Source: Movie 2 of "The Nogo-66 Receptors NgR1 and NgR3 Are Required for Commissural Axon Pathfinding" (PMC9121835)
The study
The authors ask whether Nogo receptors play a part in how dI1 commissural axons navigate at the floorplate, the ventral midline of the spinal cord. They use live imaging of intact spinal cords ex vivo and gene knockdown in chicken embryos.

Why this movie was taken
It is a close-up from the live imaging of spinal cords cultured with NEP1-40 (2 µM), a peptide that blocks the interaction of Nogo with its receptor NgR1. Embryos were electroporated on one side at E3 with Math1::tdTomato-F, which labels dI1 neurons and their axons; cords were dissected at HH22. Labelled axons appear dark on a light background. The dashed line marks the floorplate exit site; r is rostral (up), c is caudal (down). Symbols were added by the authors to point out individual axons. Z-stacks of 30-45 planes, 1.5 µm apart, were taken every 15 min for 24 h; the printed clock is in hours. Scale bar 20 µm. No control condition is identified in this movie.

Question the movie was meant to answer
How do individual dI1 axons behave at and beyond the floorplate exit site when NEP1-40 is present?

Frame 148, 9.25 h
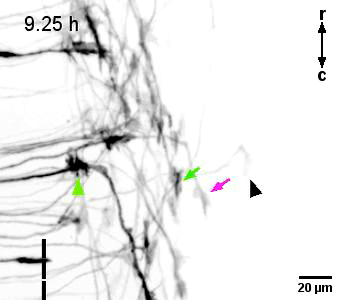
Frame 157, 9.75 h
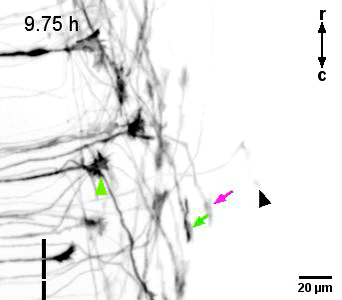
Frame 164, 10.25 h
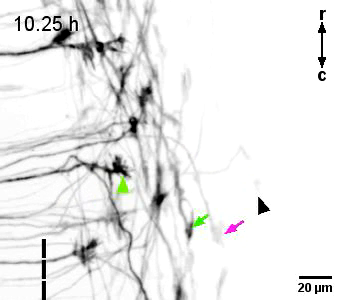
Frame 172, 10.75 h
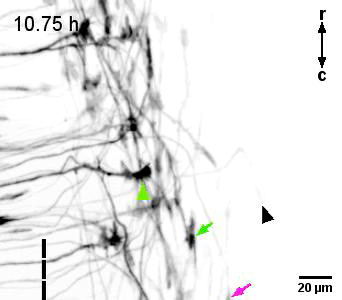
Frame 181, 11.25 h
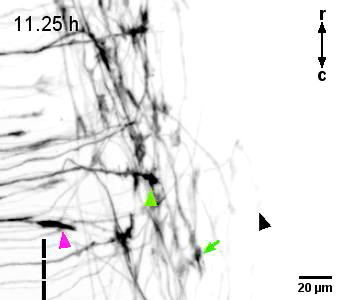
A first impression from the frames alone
Growth cones alternate between slim fast runs and fanned pauses, and each pause can reset heading: a run-and-tumble-like search. Seen: compact spindles cover ground at about 50-100 µm/h, then fan out, slow or stop, and often resume on a different or opposite heading (slim axon, blue-, green- and magenta-arrowhead axons, and the hairpin axon). Established: growth cones, including untreated dI1 ones, enlarge and slow at choice points. Inference: what looks unusual is weak memory of heading across pauses, so NEP1-40 might affect persistence of direction more than the decision to pause or the motor itself.

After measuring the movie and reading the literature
Axons stall and fan, but mostly keep course
In one drug-treated spinal cord, growing nerve tips sped up, slowed and fanned out, but after 23 of 30 measured pauses they carried on within 45 degrees of their old direction, and one untreated axon also made a hairpin turn after stalling; whether the drug changes this slightly could not be tested.

One needed test could not be run properly: heading across pauses in treated versus control axons at the same place. Beyond 25 µm from the exit I have 30 pauses in Movie 2 but only 4 from controls, 2 vehicle axons. What follows concerns 17 hand-tracked growth cones in one NEP1-40 field.

The raw behaviour is partly there. Cones change between spindles and fans and advance in fits and starts. Over 258 steps the median speed was 30 µm/h, and 50-100 µm/h is about the top quarter. Slim cones were faster, but weakly (rho 0.24, p=0.009). Shape is a continuum; speed prefers two components only on its raw scale. The first axon fans and forks while still advancing at 60-93 µm/h.

The central claim, that pauses erase heading, does not hold in its strong form. After 23 of 30 pauses (12 axons) the cone continued within 45°; 3 of 30 exceeded 90°. Mean cosine was 0.75 against about zero for random restarts and 0.88 within runs. The green-arrow axon stalls 75 min and resumes caudally 15° off.

Several results point the other way. Five of the 12 axons turned at least 45° at some pause, and three more than 90°. When pauses are defined by a strictly fanned shape, the median turn is 48° and only 7 of 15 stay within 45°; looser cuts give 10 of 14 and 12 of 16. At some speed settings pauses carry more turning than runs. So pauses may be modestly favoured places to turn.

Controls share the repertoire. Vehicle and scrambled cones fan and stall, and one vehicle axon goes caudally, stalls, then hairpins to rostral at 5-7.25 h. Movie 2's median pause turn (22°) is above vehicle's (6°, p=0.43), while Movie 1's NEP1-40 panel shows 6° over only 5 pauses. A small drug effect is neither shown nor excluded.

The paper reports end states and floorplate crossing speed (Fig. 2), without pause or heading analysis in what I read. The group's earlier paper PMC8248161 already describes saltatory growth in untreated dI1 axons, 5-75 µm/h in the floorplate, and shape changing with behaviour, enlarged at the exit.

Best reading (inference, about 75%): ordinary saltatory growth with occasional local redirection. Cause of the large turns, and the drug's mechanism, are untested. Limits: 2D projection, 15 min sampling, hand linking by continuity, one treated field in Movie 2.

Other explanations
1. Full run-and-tumble with heading erased at each pause. For: 3 of 12 axons show a >90° turn; raw-speed BIC. Against: cosine 0.75 versus null -0.25 to 0.24, 23 of 30 pauses <45°, no robust two states. About 3%.
2. Milder form: fanned pauses raise turning, in any condition. For: strict fan epochs median 48°, cosine 0.57; p=0.0001-0.04 at some speed settings. Against: falls away at looser cuts and with fan plus slow; slim epochs turn 35° at two cuts; position error inflates angles after slow steps. About 35% as a contributor; it would fit known choice-point behaviour.
3. The same but specific to NEP1-40. For: Movie 2 median above vehicle. Against: p=0.43 versus vehicle, Movie 1 NEP1-40 cosine 0.92 (5 pauses), vehicle hairpin. Under-powered. About 10%.
4. Contact with older axons or fasciculation sets the large turns. For: authors describe fasciculation of two axons (Fig. 2 legend); turns lie in the crowded zone. Against: I measured no contacts. About 50% as cause of those turns, untested.
5. Projection, identity swaps, 15 min sampling. For: green-arrowhead axon ambiguous at 12-13 h. Against: 2 µm jitter leaves cosine 0.67-0.85. Linking by continuity may also favour persistence; author-marked axons give 0.71.

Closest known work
PMC8248161 (Dumoulin 2021, passages opened) is the nearest. Same preparation and 15 min sampling, untreated. It states that growth cones show saltatory growth with random acceleration-deceleration pulses, 5-75 µm/h in the floorplate, streamlined cones while elongating and complex enlarged ones at the exit, where they often slightly change direction before turning. It also reports that axons did not pause during floorplate crossing, and that cones stalled at the exit after perturbation extend and retract without a clear change in directionality. Left as new: only turn angles across post-exit pauses in NEP1-40, which here mostly show retained heading.
PMC9121835 (source, opened): end states, not pause statistics.
PMC5779225 (abstract only): Shisa2/Wnt perturbation randomizes post-crossing turning.
PMC2358978 (opened): directional persistence in amoebae, a method analogue.
PMC2278142 (keyword search, no match): not informative.

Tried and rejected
Tested: two discrete states in speed and shape (only raw speed prefers two); width and area as speed predictors (none); heading reset with nine settings, tumble null, jitter and bootstrap (full reset rejected; extra turning at pauses depends on settings); pause duration versus turn (none); fan-defined pauses (strictest cut shows more turning, looser cuts do not); Movie 1 panels (10 control and 6 NEP1-40 axons) and site-matched pauses (4 control versus 30, p=0.78, cosine 0.10 in controls, uninformative as one hairpin axon dominates). Could not be run: 3D tracking, independent re-tracking, replicate cords, a scrambled-peptide test (2 pauses from 1 axon), contact scoring. Not scored: late faint paths of the black-arrowhead, blue-arrowhead and asterisk axons, anything after about 18.5 h, and terminal stalls with no restart.

